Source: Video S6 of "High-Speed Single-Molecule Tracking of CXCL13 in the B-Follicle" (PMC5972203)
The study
The authors build a high-speed fluorescence microscope and tracking software to measure how single molecules of chemokines (small secreted proteins that guide immune cells) move, in buffer, in collagen gel and in tissue.

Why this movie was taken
It is the tissue experiment. A 10 µm frozen section of popliteal lymph node from a wild-type C57BL/6 mouse (not living tissue) was incubated overnight with human CXCL13 carrying the far-red dye Alexa Fluor 647, then washed for 30 s. B-cell follicles were located beforehand at low magnification with a FITC antibody to B220, a B-cell marker; the movie was taken at high magnification under red excitation. Single panel: red is far-red fluorescence, to which tissue autofluorescence may also contribute; white lines are drawn by the software over the spots it tracks. Exposure 1.98 ms per frame; clock in ms at top right, 0 to 97 ms; playback slowed 100×. Scale bar 1 µm; 120 nm per pixel.

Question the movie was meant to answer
Where in the follicle are fluorescent spots detected and tracked, and how does each move over time?

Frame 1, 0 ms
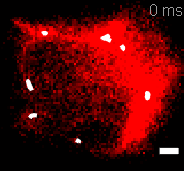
CXCL13 is the chemokine that organises the B-cell follicle. In a living node, follicular stromal cells, including follicular dendritic cells, secrete it, and B cells carrying its receptor CXCR5 follow it in. It also binds heparan sulphate and other matrix components, so it forms both soluble and immobilised gradients (PMC7376062). In this frozen section nothing is secreting or crawling; the experiment tests only how added, labelled CXCL13 moves among the binding sites the tissue retains. After the 30 s wash, most freely diffusing protein has probably gone, favouring bound or slowly exchanging molecules.

At 0 ms the far-red signal is very uneven. A dense band, saturated in places, curves around a dim region about 5 µm across, roughly lymphocyte-sized. The band could be matrix or stromal processes beside a cell, but B220 is not shown here, autofluorescence may contribute, and the narrow excitation beam used in this method may itself set part of the outer limit, so brightness alone does not map CXCL13. The seven tracked spots lie on the band, its thinner extension and the dim region's margins, with none in the interior, suggesting that binding sites are at cell borders or in matrix. Their outlines span only about 0.3–0.7 µm, and several already contain more than one step, so those spots had been followed, close to one place, before this clip begins.

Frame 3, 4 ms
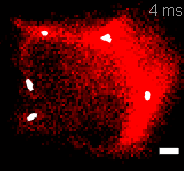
The tracked spots now split into persistent and brief ones, as expected if some CXCL13 is held by the tissue while other molecules visit only fleetingly. Five of the original seven tracks survive to 4 ms. Three keep the same outline, while the two at the dim region's outer margin gain only small additions. In water, a protein this small would typically move about 1 µm per 2 ms, so these spots are probably bound or strongly hindered, though fixed autofluorescent grains would look the same.

One track at the lower margin is gone by 2 ms, and one on the dense band by 4 ms. At the lower margin a small fluorescent point stays visible where the track was, so a missed detection is likelier there than departure; the band is too bright to tell. Two more tracks exist only at 2 ms: a tiny one at the margin and a straight one, about 0.5 µm long, inside the dim region. The interior track weakens my earlier suggestion that sites are confined to borders. It could be a mobile molecule crossing focus or chance linking of noise.

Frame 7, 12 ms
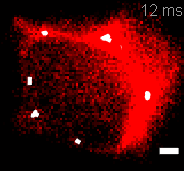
The labelled CXCL13 signal now splits by location: spots on the dense band and its extension stay put, while tracks along the dim region's outer margin break and restart within a few milliseconds. The three band and extension tracks keep their outlines through 12 ms, consistent with tight retention. My earlier reading leaned too heavily on this, because an unchanged outline may hide sub-outline motion, and bright autofluorescent structure would do the same.

At the outer margin, the upper track gives way to a smaller one by 6 ms. A separate track then occupies a site over 1 µm along the margin at 8–10 ms, and another lies near the original place at 12 ms. No line joins them, so travel by one molecule is not shown. The lower track lengthens at 6 ms, then by 8 ms a compact one starts about 0.2 µm away and grows slightly. This could be rebinding at clustered weak sites, or blinking and broken linking of one held molecule. At the lower margin a track restarts by 10 ms within about 0.1 µm of the spot lost at 2 ms, where the fluorescent point had persisted, favouring renewed detection of a fixed spot over a new arrival.

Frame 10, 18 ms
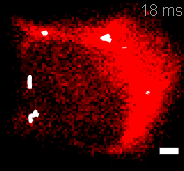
The labelled CXCL13 at the dim region's outer margin now stays local while its tracks lengthen. Both tracks there persist from 12 to 18 ms. The upper one gains a little at one end, then more at the other, along the margin; the lower one bends outward and then along it, each reaching about 0.8 µm. New excursions of only about 0.1–0.2 µm per 2 ms fall well below free diffusion in water. They could be short hops between closely spaced weak sites, but binding of CXCL13 to dense heparan sulphate lasts minutes in surface binding assays (dissociation about 0.006 per second; PMC5666081), so release and recapture every few milliseconds would need much weaker sites. A held molecule localised imprecisely against uneven background would look similar.

Retention on the dense band is less uniform than I wrote: one of its long-lived tracks ends by 14 ms. A tiny track starts within about 0.2 µm and thickens by 18 ms, as expected of a spot jittering in place, so broken linking of one spot is likelier than exchange. The other two keep their outlines. Elsewhere on the band, tracks flicker briefly, possibly noise, and the lower-margin track is lost by 16 ms although its fluorescent point remains.

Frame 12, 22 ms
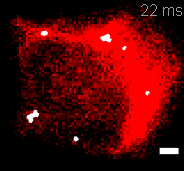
Labelled CXCL13 is now tracked at only one of the two outer-margin sites. The upper margin track is gone by 20 ms; its neighbourhood stays about as bright as before, so a missed detection is at least as likely as release. The lower one persists and gains a short outward lobe by 22 ms, its whole outline still about 0.8 µm across, as expected of short hops between nearby sites or scatter around one site.

Inside the dim region, a straight track about 0.6 µm long exists only at 20 ms. That could be a weakly hindered molecule crossing focus, but it lies about 2 µm from the lost margin track, and no line joins them. A chance link of noise is equally plausible.

Three spots behave as if held: the two small tracks on the dense band and one at the lower margin, back at the site used at 0 and 10–14 ms, all thicken in place over 20–22 ms. The large band track is unchanged, and the extension track widens only slightly, within likely localization error.

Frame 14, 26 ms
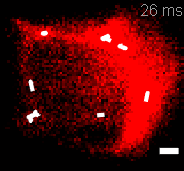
Labelled CXCL13 now shows longer steps at two places where tracks had been compact or absent, so some of it may be moving between sites. The small track beside the large one on the dense band lengthens at 24 ms to about 0.4 µm, toward its neighbour, then thickens slightly. At the upper outer margin a tiny track appears at 24 ms, back at the site lost at 20 ms, and by 26 ms extends about 0.4 µm along the margin. Steps this size exceed the earlier local excursions but remain short of free diffusion in water. Brief release followed by recapture is possible, but the study's CXCL13 immobilised on heparan sulphate also gives occasional tracks this long, so one such step does not prove unbinding.

I was too quick to group three spots as held at 22 ms: one has lengthened, and farther along the band the third gives way to a blunt, straight track, either one step or a fresh link. The lower-margin track is lost by 26 ms, but its fluorescent point remains. Another isolated track in the dim interior at 26 ms could be noise.

The extension and large band tracks are unchanged; the lower outer-margin track gains only a tiny inward tip, supporting continued confinement there.

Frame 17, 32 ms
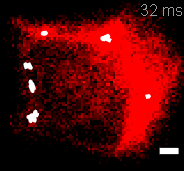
Labelled CXCL13 is now retained mainly along the dim region's outer margin, where three spots explore small patches without travelling between them. A new spot, about 1 µm from its neighbour, starts at 28 ms and widens through 32 ms. That neighbour lengthens slightly, then thickens sideways, so its longer step at 26 ms has turned into local scatter. Molecules rattling among nearby weak sites or held molecules localised imprecisely would both look like this.

The lowest margin track gains a blunt inward lobe at 28 ms that vanishes by 30 ms while the rest remains. The tip I read at 26 ms may therefore have been a separate, overlapping track.

The interior track adds a second step of about 0.45 µm at 28 ms, turning sharply, before being lost, making chance noise somewhat less likely and a briefly visible, hindered molecule more plausible.

On the band, the small track beside the large one is lost by 28 ms. Farther along, a compact spot replaces the straight track at its midpoint, suggesting jitter or mislinking rather than a real step. The large band and extension tracks are unchanged, and the lower-margin site is tracked for a single frame at 30 ms.

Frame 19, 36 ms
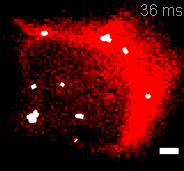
Labelled CXCL13 now appears more often inside the dim region while two of the three outer-margin tracks end, so my claim at 32 ms that it was retained mainly at that margin was premature. The upper margin track is gone by 34 ms. Its neighbour, followed since 24 ms, gives way by 36 ms to a compact track within about 0.1 µm, more likely the same spot relinked, or rebinding at that site, than escape.

In the interior, one track appears at 34 ms and by 36 ms has extended to about 0.45 µm, suggesting a hindered molecule. A second exists only at 34 ms; a compact one then lies about 0.6 µm away, with no line joining them. Moving molecules crossing focus or noise could explain these.

On the band, a new track grows slightly over 34–36 ms, and the farther spot changes outline without leaving its place, supporting jitter and relinking. The lowest margin, extension and large band tracks are essentially unchanged, consistent with firm retention or fixed autofluorescence.

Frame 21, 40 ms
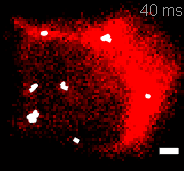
Labelled CXCL13 now appears to be briefly held inside the dim region as well as at its edges. The compact interior spot stays at its site, thickening at 38 ms and then taking a short sideways excursion by 40 ms, all within about 0.6 µm. That makes my 36 ms reading of a molecule crossing focus, or noise, less likely for this spot; weak capture above, below or within a sectioned cell is plausible. The other interior track is lost by 38 ms.

At the outer margin, the relinked spot lengthens over both steps to about 0.5 µm, suggesting local hopping, though localization error contributes. On the band, the newest track steps about 0.4 µm along it at 38 ms and is lost by 40 ms, as expected of release then escape or defocus, though bleaching or mislinking fits too.

At the lower margin, a tiny track vanishes at 38 ms and another appears within about 0.1 µm at 40 ms. The fluorescent point there stays visible in between, so a missed detection is likelier than rebinding. The other four tracks are unchanged.

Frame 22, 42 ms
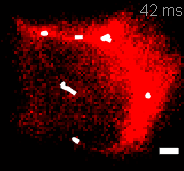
Labelled CXCL13 at the interior site now behaves as if weak capture has given way to a longer move. Its track extends about 0.5 µm toward the dense band, roughly along the excursion begun by 40 ms. Release followed by hindered diffusion is plausible, but one step could also be a link to a neighbouring spot or noise, and two aligned steps do not show directed transport.

Both remaining outer-margin tracks end by 42 ms. The lowest had stayed in one patch for about 30 ms, and a fluorescent patch roughly 1 µm wide is still there without a track. Release or bleaching of one dye on that patch could pass unseen, but losing both tracks together while the patch remains makes missed detection the simpler explanation.

A straight track about 0.4 µm long appears where the band's extension joins it, too brief to classify. The lower-margin spot lengthens by only about 0.1 µm, within likely localization error; the three other band and extension tracks are essentially unchanged.

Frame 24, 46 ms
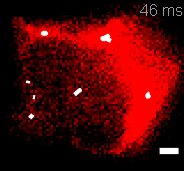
Labelled CXCL13 is again tracked along the dim region's outer margin, so losing both tracks there at 42 ms did not mean the sites had emptied for good. The margin has no tracks at 44 ms, though the lowest site's fluorescent patch is still visible; by 46 ms three small ones lie about 1 µm apart. Molecules may be binding afresh, but a joint loss followed by a joint return over a patch that never went dark again points to missed or broken detection.

In the interior, the long track ends by 44 ms and a tiny one appears about 0.2 µm beyond its far end. By 46 ms the new track is about 0.4 µm long, reaching back to roughly where the earlier step finished. That supports a real spot there, probably hopping locally after its longer move, though no line joins the two tracks.

The junction and lower-margin tracks are lost by 44 ms; the lower-margin point itself can still be seen. The large band and extension tracks are unchanged, and the farther band spot gains only a tip, within likely localization error.

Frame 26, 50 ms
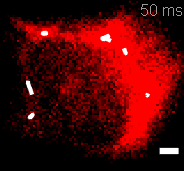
Labelled CXCL13 at the dim region's outer margin now appears to slide from site to site instead of rattling in one patch. The upper track lengthens along the margin to about 0.5 µm at 48 ms and 0.8 µm by 50 ms. Its middle neighbour also runs about 0.6 µm along the margin at 48 ms, then is lost. Hindered diffusion along a strip of weak sites, such as matrix sugars at a cell border, would give such moves without directed transport. However, the upper track ends near where the middle one began, so linking separate spots is a serious alternative. The lowest spot shifts only about 0.1 µm, within likely localization error.

The interior track is lost by 48 ms, through escape, bleaching or missed detection. On the band, the farther spot's track ends and a tiny one restarts at the same site, probably the same held spot relinked, while a new spot appears nearer the large track and barely moves. The large band and extension tracks are unchanged.

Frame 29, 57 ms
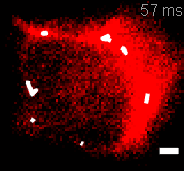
Labelled CXCL13 at the upper outer margin now looks recaptured after its run. By 53 ms its track turns about 0.3 µm inward, toward the dim region, then barely changes through 57 ms. The turn and stop argue against my 50 ms picture of sliding along a margin strip; a few hindered steps ending at another weak site fit better, though linking of separate spots remains possible.

The lowest margin spot lengthens slightly outward at 53 ms and ends by 55 ms, as a tiny track starts about 0.2 µm away and thickens, consistent with rebinding or relinking.

At the farther band site, two tiny tracks coexist at 55 ms, and one straight track about 0.5 µm long spans their positions at 57 ms. This weakens my reading of one held spot: neighbouring molecules may be exchanged by the linker. The spot nearer the large track creeps only about 0.1 µm, within likely localization error. The large band and extension tracks are unchanged, and a tiny lower-margin track at 57 ms is too brief to classify.

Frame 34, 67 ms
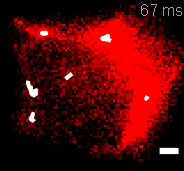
Labelled CXCL13 at the dim region's outer margin is now held locally after its earlier moves. The upper track only thickens at its inner end, where the run finished, strengthening the recapture reading. The lowest spot lengthens by about 0.2 µm by 61 ms, then barely changes. Both fit molecules rattling among nearby weak sites, though localization error could give the same outlines.

In the interior, three brief tracks appear within about 0.3 µm of one another at 59, 61 and 63 ms. That recurrence makes a weak site or a poorly linked spot likelier than independent noise. A separate track at 63 ms and another at 67 ms each last one frame and cannot be classified.

At the farther band site, the straight track again gives way to compact ones at its midpoint, favouring relinking over travel. The spot nearer the large track lengthens to about 0.8 µm at 65 ms, then is lost by 67 ms; release, bleaching or missed detection could explain that. The lower-margin track also ends after 8–10 ms, but its site remains brighter than its surroundings, favouring missed detection. The large band and extension tracks are essentially unchanged.

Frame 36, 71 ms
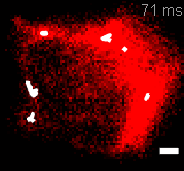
Labelled CXCL13 is in a quiet phase: every spot that can be followed stays confined, with no run or long step. The upper outer-margin track keeps its outline, extending its hold after the earlier run, while the lowest gains a lobe of only about 0.1 µm at 69 ms. The farther band spot creeps by a similar amount, and the large band track gains a small tip by 71 ms. Weak rebinding at neighbouring sites or localization error could produce all of these. The extension track is unchanged.

The interior track is lost by 69 ms without a further step, leaving noise or a brief visitor equally possible. On the band, a tiny track at 71 ms starts about 0.1 µm from where the spot beside the large track was lost by 67 ms. That site has been tracked repeatedly since 0 ms, so renewed detection of a held or blinking molecule, or reoccupation of a fixed site, is likelier than an unrelated arrival.

This calm may partly reflect selection: freely diffusing CXCL13 would smear over roughly 1 µm within one exposure, and no step linked so far exceeds about 0.65 µm, so the tracker favours slow or bound molecules and fixed autofluorescence.

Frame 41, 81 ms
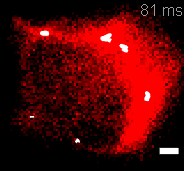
Labelled CXCL13 at the two main outer-margin sites stays confined until 79 ms, when both tracks end. Over 73–79 ms the upper track keeps its outline while the lowest broadens only slightly; a straight track about 0.6 µm long, more than 1 µm farther up the margin, and a compact interior one each exist only at 73 ms, too brief to classify. By 81 ms both long-lived margin tracks have gone, and a tiny one restarts within the lowest one's outline, so that site is probably relinked rather than emptied. The upper spot had lasted over 30 ms, so unbinding or bleaching would fit. However, an interior spot that had thickened in place since 77 ms is lost at the same step, and the margin pair was also lost together at 42 ms, making shared detection failure a serious alternative for dim spots.

On the band, the newcomer from 71 ms stays compact, then by 81 ms spreads to about 0.5 µm toward the large track, suggesting short hops or localization error. A lower-margin track restarts at its usual site at 79 ms and grows slightly. The three older band and extension tracks barely change, still consistent with retention or autofluorescence.

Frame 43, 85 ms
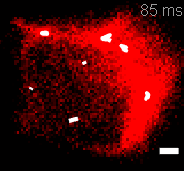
Labelled CXCL13 is now followed continuously only on the dense band and its extension. By 83 ms no tracks remain at the dim region's margins or interior. The restarted lowest-margin track is gone, although the fluorescent patch there remains, and the lower-margin track is lost too. Release or bleaching could end each track, but dim spots vanishing together over a pattern that stays in place again points to shared detection failure.

By 85 ms three new tracks appear: two short ones, at the outer margin and inside near the band, and a straight one about 0.45 µm long in the lower interior. The last lies about 1 µm from the lost lower-margin spot, with no line joining them; a hindered visitor or chance linking would fit.

The four band and extension tracks change only slightly. Two have lasted since 0 ms, longer than I would expect of one dye under strong excitation, so clustered molecules or fixed autofluorescence deserve more weight there.

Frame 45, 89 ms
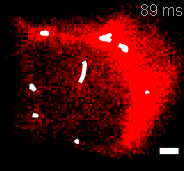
Labelled CXCL13 now makes its longest move so far inside the dim region, as expected of a molecule that is hindered but not held. The small spot near the dense band steps about 0.5 µm away from it by 87 ms, then about 0.45 µm farther into the interior by 89 ms, curving slightly. Fluorescence beside its leading end rises by roughly half at 89 ms, which favours a real spot over a purely chance link, although the detector also selects bright fluctuations. These steps approach free diffusion in water more closely than the local scatter does, but two aligned steps do not show directed transport, and mislinking remains possible. The lower-interior track lengthens by about 0.2 µm at 87 ms and is lost by 89 ms.

Outer-margin detection recovers: the upper spot thickens in place, while compact spots appear at the lowest site and lower margin at 87 ms and persist. Their joint return after a joint loss again fits missed detection, though fresh binding is possible.

On the band, the farther track ends by 87 ms and restarts within its old outline, so relinking is likelier than escape. The three other band and extension tracks barely change.

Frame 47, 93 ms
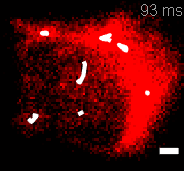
Labelled CXCL13 inside the dim region has slowed sharply after its long run, so "hindered but not held" at 89 ms now fits only the run itself. After two steps of nearly half a micrometre, its track gains only about 0.1 µm at 91 ms and a similar sideways tip at 93 ms, while fluorescence beside that end stays raised at 91 ms and then starts to fade. Recapture at a weak site above, below or within the sectioned cell is plausible, echoing the run and stop at the upper outer margin. Yet a run mislinked onto a stationary spot would look the same.

At the outer margin, the lowest spot steps outward by roughly 0.3 µm at 91 ms, then only hooks slightly, like a hop between neighbouring sites or localization error. The upper and lower-margin tracks are both lost by 91 ms while other dim spots remain tracked. The lower-margin fluorescent point is still visible, so local missed detection explains that loss better than release; the upper one cannot be decided.

A new interior spot at 93 ms is unclassifiable. The band and extension spots barely change.

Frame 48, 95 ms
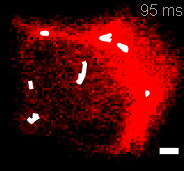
Labelled CXCL13 inside the dim region doubles back, as expected of undirected, hindered diffusion rather than transport. After slowing at the end of its run, the tracked spot adds a step of about 0.45 µm back alongside its own path, as long as the steps of the run itself. My recapture reading at 93 ms therefore needs loosening: the molecule may be hopping among weak sites over nearly half a micrometre rather than sitting at one, although localization error or a link to a neighbouring spot could give the same reversal.

The lowest outer-margin spot only thickens slightly, consistent with local confinement. A short track at the upper margin, nearly 2 µm away and back at a site tracked often before, could be fresh binding or renewed detection, but one frame cannot decide. The other interior spot, new at 93 ms, is already lost, leaving a brief visitor or noise equally possible.

On the band, the farther spot gains a tip of about 0.1 µm, within likely localization error; the three other band and extension tracks are unchanged.

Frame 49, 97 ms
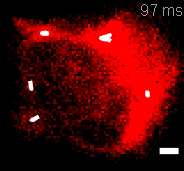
Labelled CXCL13 ends the movie with one mobile spot and one apparently held spot lost together. The interior spot disappears right after doubling back, so the next frame does not show whether it was hopping among weak sites. The band spot nearest the large track ends after about 26 ms; release, bleaching or missed detection could explain either loss.

At the outer margin, a straight track about 0.4 µm long replaces the hooked one within its old outline, favouring relinking or rebinding over escape. The upper spot persists and lengthens by only about 0.1 µm, making it likelier to be a real, locally confined spot than one-frame noise. The farther band spot barely changes; its site has carried a track throughout the movie, though the track itself restarted several times.

The large band and extension tracks have lasted all 97 ms, so clustered CXCL13 or autofluorescence remains likelier there than one dye. Elsewhere, recurrence at the same few places over a fluorescence pattern that hardly changes fits mostly immobile protein or structure detected intermittently, with occasional longer moves; weak, reversible capture is possible but not shown by the tracks.

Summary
CXCL13 guides B cells through a follicle, and its spread depends on the balance between diffusion and capture by tissue sites. This section is dead, so the movie can test only how added protein moves after washing. The far-red pattern stays fixed: a dense band beside a dim, roughly lymphocyte-sized region. Two tracks, on the band and its extension, last from 0 to 97 ms, and a third band site always carries a track, though that track restarts several times. Around the dim region, spots usually stay within outlines under about 0.9 µm and recur at the same few places. Outer-margin tracks are lost by 42 ms, return at 46 ms, vanish by 83 ms and are present again at 97 ms, but the lowest margin patch and the lower-margin point remain fluorescent without a track, so much of this turnover is probably missed detection rather than sites emptying. Longer moves are rare: an outer-margin run at 48–53 ms ending in a stop, an interior step of about 0.5 µm at 42 ms, and an interior run at 85–89 ms that slows, then doubles back at 95 ms. Mostly held protein with occasional hindered moves fits this. Release and recapture within milliseconds is possible only at weak sites, since CXCL13 leaves dense heparan sulphate over minutes in binding assays (PMC5666081).

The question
The movie answers this partly. It shows clearly where tracks are drawn: on the dense band and its extension throughout, repeatedly at a few outer- and lower-margin sites, and briefly in the interior (including 20, 26–28, 34–46, 59–67, 77–79 and 85–95 ms). It shows motion less clearly. Most spots stay local, with a few longer moves, and no single linked step exceeds about 0.65 µm, so fast molecules would be missed. It cannot prove that each spot is one CXCL13 molecule, separate unbinding from bleaching or blinking, or yield reliable diffusion coefficients by eye. Nor does it show B220, so the place of these spots within the follicle rests on the earlier low-magnification image.

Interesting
1. Spots recur at the same sites. The lower-margin point is tracked in nine separate episodes from 0 to 89 ms, and the band site beside the large track in six from 0 to 95 ms. Very sure of the recurrence; for the lower-margin point, moderately sure that it is one fixed feature detected intermittently, because it stays visible between episodes. CXCL13 immobilised on heparan sulphate in the same study also gives broken, recurring tracks. Heparinase lowers CXCL13 binding and speeds its diffusion in human tonsil sections (PMC7376062), so heparan sulphate is a reasonable holder, though untested here. Test with heparinase, excess unlabelled CXCL13 and two-colour CXCL13.

2. Two tracks last the whole movie, which could mean clustered CXCL13 or fixed autofluorescence. Very sure they persist, unsure what they are. Test with unlabelled sections, a dye-labelled non-binding protein and counting of bleaching steps.

3. Interior spots sometimes run and then slow (85–95 ms), perhaps CXCL13 moving through a cut-open cell, or above or below it, between weak sites. Fluorescence rises beside the end of that run, which favours a real spot, but low confidence in the path because mislinking would look the same. Test with a membrane stain, three-dimensional tracking, CXCR5-deficient tissue and simulated random linking.

